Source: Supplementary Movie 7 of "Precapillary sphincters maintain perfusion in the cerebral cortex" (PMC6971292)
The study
The authors use two-photon microscopy in living mice to examine the sites where first order capillaries branch off penetrating arterioles, and the mural (contractile wall) cells there. They call a narrowing of the lumen at the branch point, encircled by a mural cell, a precapillary sphincter.

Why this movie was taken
It is part of the work on these vessels under pathological conditions, here cardiac arrest (CA). Two recordings are shown one after the other. First: an NG2-dsRed mouse, a hyperstack (repeated z-stacks) of two penetrating arteriole branches with precapillary sphincters; red is dsRed under the NG2 promoter, which marks mural cells but also cells of the oligodendrocyte lineage. Second: a wild-type mouse with astrocytes stained red by SR101. In both, green is FITC in the vessel lumen. Printed labels give the time relative to cardiac arrest: the first frame reads "Pre CA", the last "45 min CA". The frame interval is not stated. Scale bars 20 µm.

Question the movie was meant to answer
Do the vessel lumen and the red-labelled cells change after cardiac arrest, and if so how, where and when?

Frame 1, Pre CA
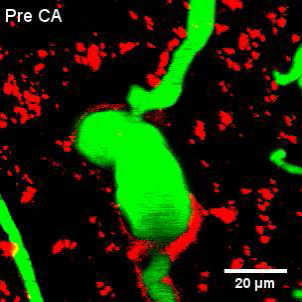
A penetrating arteriole carries blood from the brain surface into the cortex and feeds the capillary bed through first order branches. Mural cells wrap its wall, and their actomyosin tone, set by calcium and opposed by blood pressure, fixes the lumen diameter. Where a branch leaves, an encircling mural cell can pinch the entrance into a precapillary sphincter. Such a narrow mouth should strongly affect flow and the pressure passed downstream, since resistance rises steeply as radius falls.

Before arrest, the vessels are open and filled with FITC plasma. The arteriole lumen is about 20 µm across. The upper branch narrows to a few micrometres at its origin, then widens into a bulb and a capillary of roughly 8 µm, with weak dsRed beside the neck. At the lower branch, strongly dsRed-positive mural cells flank the neck and continue along the capillary; its lumen is dim, probably because it lies partly out of the bright plane, so its width is less certain. The scattered dsRed bodies in the tissue are probably oligodendrocyte-lineage cells and their processes.

Cardiac arrest will remove both perfusion pressure and oxygen. The lumen could therefore collapse passively, or be squeezed by mural cells that can no longer control calcium as ATP falls. Whether narrowing is focal at mural cells or general should help separate these.

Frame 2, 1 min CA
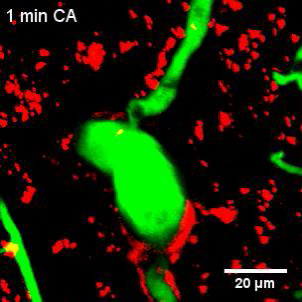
Within a minute of arrest, the vessels have lost the pressure that held them open and blood has slowed sharply. Discrete dark gaps now cross the upper capillary and its bulb. They are probably blood cells excluding FITC, moving slowly enough to be imaged without blurring or streaking.

The arteriole wall has drawn inward by up to about 3 µm near the upper branch, and the capillary has slimmed from about 8 to 6–7 µm. At the lower branch, the dsRed-positive mural cell moves in with the wall while neighbouring tissue cells stay put, so this is unlikely to be simple drift. The upper neck is now a thin, dim strand, and the lower neck carries little FITC, though trapped cells or a focus shift could also dim them.

Such early, modest and widespread narrowing best fits elastic recoil and remaining mural tone acting against little pressure. Energy failure probably contributes little yet, and extra contraction at the sphincters remains unproven.

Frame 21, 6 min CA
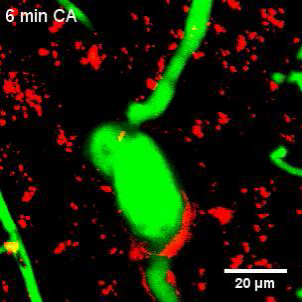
Blood keeps shifting after arrest: by 2 min the dark gaps have left the upper capillary and plasma fills it evenly. Residual pressure or elastic recoil of the vessels probably pushed the cells on. The upper neck also refills, so trapped cells had dimmed it. In a capillary away from the arteriole, dark gaps enter the plasma at 6 min, so blood cells still move late.

The arteriole's shoulder beside the upper branch draws in by about 3 µm between 2 and 4 min. Its trunk holds its width until about 4 min, then loses about 2 µm, and the upper capillary beyond the bulb slims from about 6 to 5 µm. From 4 min, FITC fades where the upper neck joins the arteriole, to less than half by 6 min. At the lower branch, the strongly dsRed-positive mural cell reaches further across the mouth, with a thin strand towards the opposite flank; FITC there is dim but falls little, and the capillary beyond stays open.

The upper mouth therefore looks more affected than its capillary, which fits mural contraction as falling ATP lets calcium rise. However, a new vessel has come into view since 3 min, indicating a depth shift, so true closure remains unproven.

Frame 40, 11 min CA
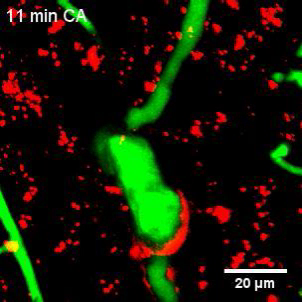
The arteriole itself now constricts strongly, well after perfusion pressure was lost. Its wall draws in gradually at first and faster after 9 min, taking the lumen from about 18–20 µm to about 12 µm near the upper branch and 14 µm near the lower one. A waist forms between these segments, so the closure is uneven. The side lobe loses most of its FITC. Nearby dsRed-positive bodies and the upper bulb are drawn about 2 µm toward the shrinking arteriole, while distant cells and vessels barely move, so a focus shift cannot explain most of this.

At the lower mouth, the dsRed-positive mural cells now form a thicker, nearly continuous band, but a dim strand of FITC still crosses it, so the mouth is not shut. Both capillaries dim but stay open, the upper slimming to about 4 µm. In the capillary away from the arteriole, the dark gaps travel about 10 µm along it and are gone by 11 min, so blood is still being shifted without a heartbeat, perhaps displaced by the constricting vessels.

The delay and acceleration favour active contraction over passive recoil. In brain slices deprived of oxygen and glucose, pericyte calcium rises and capillaries constrict at pericyte somata [PMC9057602], so calcium is probably rising here too, though swelling tissue could also press the wall inward.

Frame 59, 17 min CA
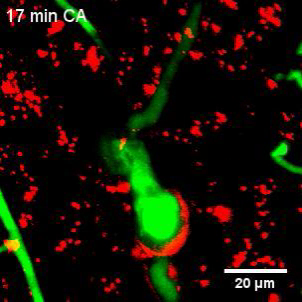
Constriction deepens in the arteriole segment that feeds the upper branch and in the upper capillary, so the failure is spreading beyond the branch mouths. Between the two branches the arteriole tapers from about 12 to 8–9 µm. The dsRed-positive cell on its flank reaches roughly 2 µm further in with the retreating wall, suggesting attachment. The lower segment, partly encircled by dsRed-positive mural cells, shrinks far less, to about 13 µm.

Plasma briefly reappears in the upper neck at 11–12 min and then fades, so the neck was not sealed. From about 13 min the upper capillary loses more than half its FITC and slims along its length, most clearly at its far end, from about 5 to 3 µm. The lower capillary and more distant capillaries stay open, which argues against dye bleaching or general compression by swollen tissue. Contracting mural cells may be squeezing plasma out, but the fading outpaces the narrowing, so packed blood cells or a depth shift probably contribute.

The arteriole's upper end dims at 12 min, recovers, then fades again, so some of that loss may also be a depth shift. A faint FITC thread still crosses the upper neck, so complete closure is not shown.

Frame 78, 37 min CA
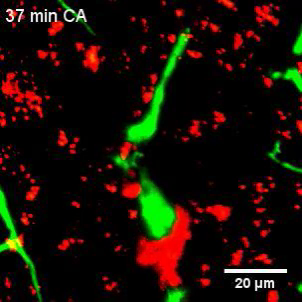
The arteriole and both branch mouths now constrict to near-disconnection, and the lumen breaks into separate pockets of trapped plasma. The first stretch of the lower branch shuts quickly: from 18 min its initial 10 µm narrows, and by 21 min it holds no FITC. A dsRed-positive cell that had lined its side then lies across the former lumen, and by 32 min it has merged with the band at the mouth into one broad mass. These mural cells have probably shortened and bunched as the wall closed, perhaps with swelling.

The arteriole segment feeding the upper branch loses its plasma between 18 and 29 min, leaving irregular FITC remnants separated from the still-filled bulb. The pocket between the branches halves in length to about 20 µm by 33 min, then slows. The upper capillary and bulb are pulled toward the arteriole.

A distant capillary also thins, from about 3 to 1.5 µm and mostly by 29 min, so general tissue swelling may now contribute alongside contraction. The brighter upper capillary does not show reperfusion: it probably reflects a depth shift, as other vessels enter view. Sustained contraction, perhaps approaching rigor as ATP runs out, fits best, but dsRed reports neither calcium nor cell death.

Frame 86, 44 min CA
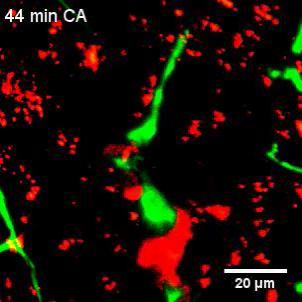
The arteriole is still closing more than 40 min after arrest, so its wall had not locked at a fixed diameter by 37 min. Little changes until 39 min. From about 41 min the plasma pocket between the branches retreats at both ends, shortening from roughly 20 to 16 µm while its width falls by less than 1 µm. It is being shut from its ends, and the remaining plasma probably escapes in depth or leaks slowly.

At the lower mouth, the dsRed-positive mural mass fills in and stays broad. At the upper mouth, a faint dsRed-positive band strengthens beside the neck from 41 min. It resembles the weakly labelled arteriole wall seen there before arrest, so it is probably that wall drawn in by contraction, although a depth shift could also reveal it. The bulb shrinks, and the upper capillary thins unevenly, to between 1 and 2 µm at one pinch. This weakens any idea of reperfusion and suggests local squeezing. Other capillaries change little, except one that fades along with a neighbouring dsRed-positive body, probably through a focus shift.

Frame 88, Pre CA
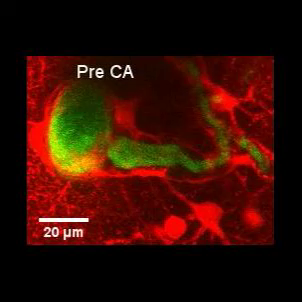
This is a second animal, before arrest, so the open vessels are a new baseline and not recovery. SR101 now marks astrocytes, which lets the movie test whether swelling glia press on the vessels, a possibility the first recording left open.

The penetrating arteriole is wide, about 24 µm across its shorter axis. Its first order branch begins at a dim, constricted neck, opens into a bulb of about 12 µm, runs on at about 9 µm and slims to about 5 µm as it curves. It then turns and continues, open and filled, past an astrocyte soma to the edge of the field. Astrocyte endfeet sheathe the arteriole and line one side of the branch, and nearby somata send out thin processes. A dark gap between endfoot and plasma at the neck probably holds the unlabelled wall, including a sphincter mural cell.

Astrocytes normally take up potassium and glutamate and exchange water through their endfeet. If they swell first after arrest, endfeet should thicken against the lumen; if mural cells contract first, the endfeet should instead be drawn inward or separate from it.

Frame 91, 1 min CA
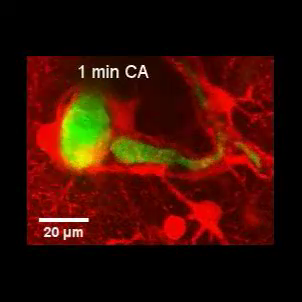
Within a minute of arrest, this arteriole and its branch narrow together and pull their astrocyte sheath with them, as in the first animal. Most of the arteriole's loss of width comes first, from about 24 to 19 µm; its long axis then shortens while the branch slims. The bulb falls from about 12 to 10 µm, the capillary from 9 to about 6 µm, and the downstream stretch that passes an astrocyte soma empties to a faint thread. The grainy FITC texture gives way to smoother plasma in the arteriole and dark mottling in the branch, so flow has probably slowed sharply.

The perivascular astrocyte moves about 4 µm inward with the retreating wall, while somata farther from the vessels stay put. Their size changes little, but the soma beside the emptied stretch and the one beside the neck both broaden by about 40% in area, and SR101 rises along the curved capillary. Brain cells are known to swell quickly once blood flow stops [PMC8536653], so early astrocyte swelling may contribute here, although relaxed stretch or a small depth shift could also explain it. Lost pressure, elastic recoil and remaining mural tone still best fit the general narrowing. The neck remains dim, so extra sphincter closure is unproven.

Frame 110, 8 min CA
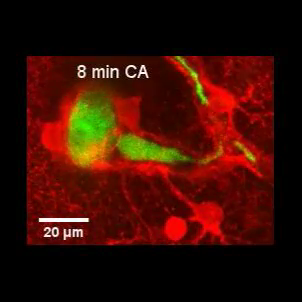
The branch now begins to close beyond its bulb, while the arteriole nearly holds its calibre. FITC first fills the mottled branch evenly by 2 min and brightens again in its far end by 4 min, so residual flow or elastic recoil probably moved blood cells on. The stretch between, beside the broadened astrocyte soma, stays almost empty and is dark by 5 min, isolating the far end. The curved capillary stays open until about 5 min, fades first at the end nearest that gap, then thins from roughly 4 to 2 µm by 8 min. The bulb remains wide and the arteriole about 19 µm, leaving a plasma pocket that tapers downstream.

This delayed, local loss fits mural contraction as ATP falls, with the site differing from the first animal, but mural cells are unlabelled here and a depth shift is evident. The neck stays dim, so further sphincter closure cannot be read.

The arteriole, its neighbouring astrocytes and the bulb shift about 2–3 µm together toward the branch, so this is displacement, not constriction. Astrocyte somata enlarge little beyond their early broadening, so the thinning is not matched by new soma swelling. Endfeet lie close to the dark stretch and the thinning capillary, so they could press on them; in spreading depression, endfeet swell as arterioles constrict [PMC6594042].

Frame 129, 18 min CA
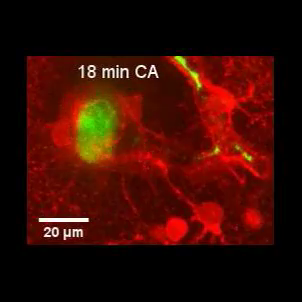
The branch now loses its plasma before the arteriole that feeds it constricts. The bulb becomes mottled by 9 min, dims and slims from about 11 to 8 µm by 12 min, and is almost empty of FITC by 14 min, as the curved capillary beyond breaks into remnants. The arteriole narrows mainly after 14 min, from about 18 to 15 µm, and its long axis shortens from roughly 30 to 26 µm.

The flanking astrocyte moves about 4 µm inward with the arteriole wall, and the endfoot below the branch also draws inward and looks thinner. A dark gap of several micrometres remains where the bulb was, so astrocytes have not filled it. This favours delayed contraction of unlabelled mural cells over endfoot swelling, and distant somata keep their size. However, fading outpaces narrowing in the bulb, and another soma has come into view, so a depth shift or packed blood cells could exaggerate its closure.

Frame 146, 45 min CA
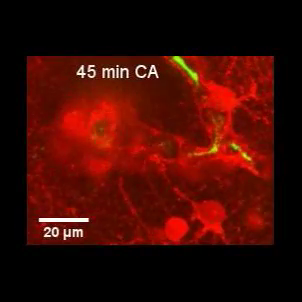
The arteriole itself now constricts almost shut, completing in this animal the late collapse seen in the first. Most of the loss is fast: between 18 and 25 min the lumen shrinks from about 16 × 26 µm to 8 × 14 µm. It then holds until about 35 min, and its remaining FITC fades to a dim core by 45 min.

Astrocyte endfeet follow the wall into the vacated space as a thick SR101 ring, and the flanking soma ends about 5 µm closer. Distant somata enlarge little if at all, so contraction of unlabelled mural cells as ATP runs out, dragging attached glia inward, fits best. Endfoot swelling could still help, because the ring looks broad.

The final fading is less certain: an endfoot patch beside the arteriole disappears and another SR101 body appears after 40 min, indicating a depth shift. Thin FITC returns along the curved capillary from about 35 min, so the earlier breaks were not necessarily permanent closures; displaced plasma or focus could explain this, and it does not show reperfusion.

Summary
Penetrating arterioles feed cortical capillaries through branch mouths, where mural tone sets the lumen against blood pressure. After cardiac arrest, both animals showed an early, modest narrowing and a later, severe one. Within 1 min, arterioles and branches slimmed together, best explained by lost pressure and elastic recoil. Residual plasma then moved and the branches largely refilled by 2 min; in a distant capillary, blood cells still shifted at 6–9 min.

In the NG2-dsRed mouse, FITC faded at the upper branch mouth from about 4 min, when the arteriole and upper capillary also began to slim. The arteriole narrowed strongly between 7 and 11 min. The first 10 µm of the lower branch shut between 18 and 21 min, and dsRed-positive cells then merged over it. Most of the remaining loss came by 33 min, leaving plasma pockets. In the SR101 mouse, a stretch of the branch beside an astrocyte emptied by 1 min, the branch thinned from 5 min and its bulb emptied by 14 min. The arteriole shrank fastest between 18 and 25 min, and astrocytes followed its wall inward. Delayed mural contraction as ATP falls and calcium rises is the likely cause, but neither was measured.

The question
The movie answers partly. The lumen clearly changes: it narrows by 1 min, then constricts severely along arterioles and first order branches, with segment-specific timing, as the Pre CA, 11 and 44 min frames show. The dsRed-positive cells at the lower mouth move inward, form a band by 11 min, and with a neighbouring cell on the closed capillary form a thick mass by 32–44 min. Astrocyte endfeet and a perivascular soma follow the arteriole wall inward (1 and 45 min). Two somata beside the vessels broaden by about 40% in area within the first minute, while somata farther away change little, so early astrocyte swelling is possible but a depth shift is not excluded. Whether sphincters close first or fully is unclear, because the necks were dim and focus shifted. Contraction is inferred. There is one recording per preparation and no control without arrest.

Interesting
First, the arteriole closes unevenly, trapping a plasma pocket that shortens from its ends between 41 and 44 min. Neighbouring mural cells may contract at different times, and trapped fluid may resist closure. I am fairly sure of the pattern, less of its cause. Mural calcium imaging with full-depth reconstruction would test it.

Second, the vessel drags its surroundings: the upper bulb and nearby dsRed-positive bodies, and an astrocyte in the other animal, move inward while cells beyond about 50 µm mostly barely do. This suggests mechanical coupling through basement membrane and endfeet. I am fairly confident of the movement, less of the coupling. Ablating single endfeet or blocking contraction before arrest would test it.

Third, a capillary away from the arteriole slims from about 4 to 1.5 µm, mostly by 29 min, with a dsRed-positive body at its junction, while others differ. Local pericyte contraction, tissue swelling or focus could explain this, so confidence is low. Deep z-stacks with a pericyte-specific label, a Rho kinase inhibitor and extracellular-space measurements would separate them.

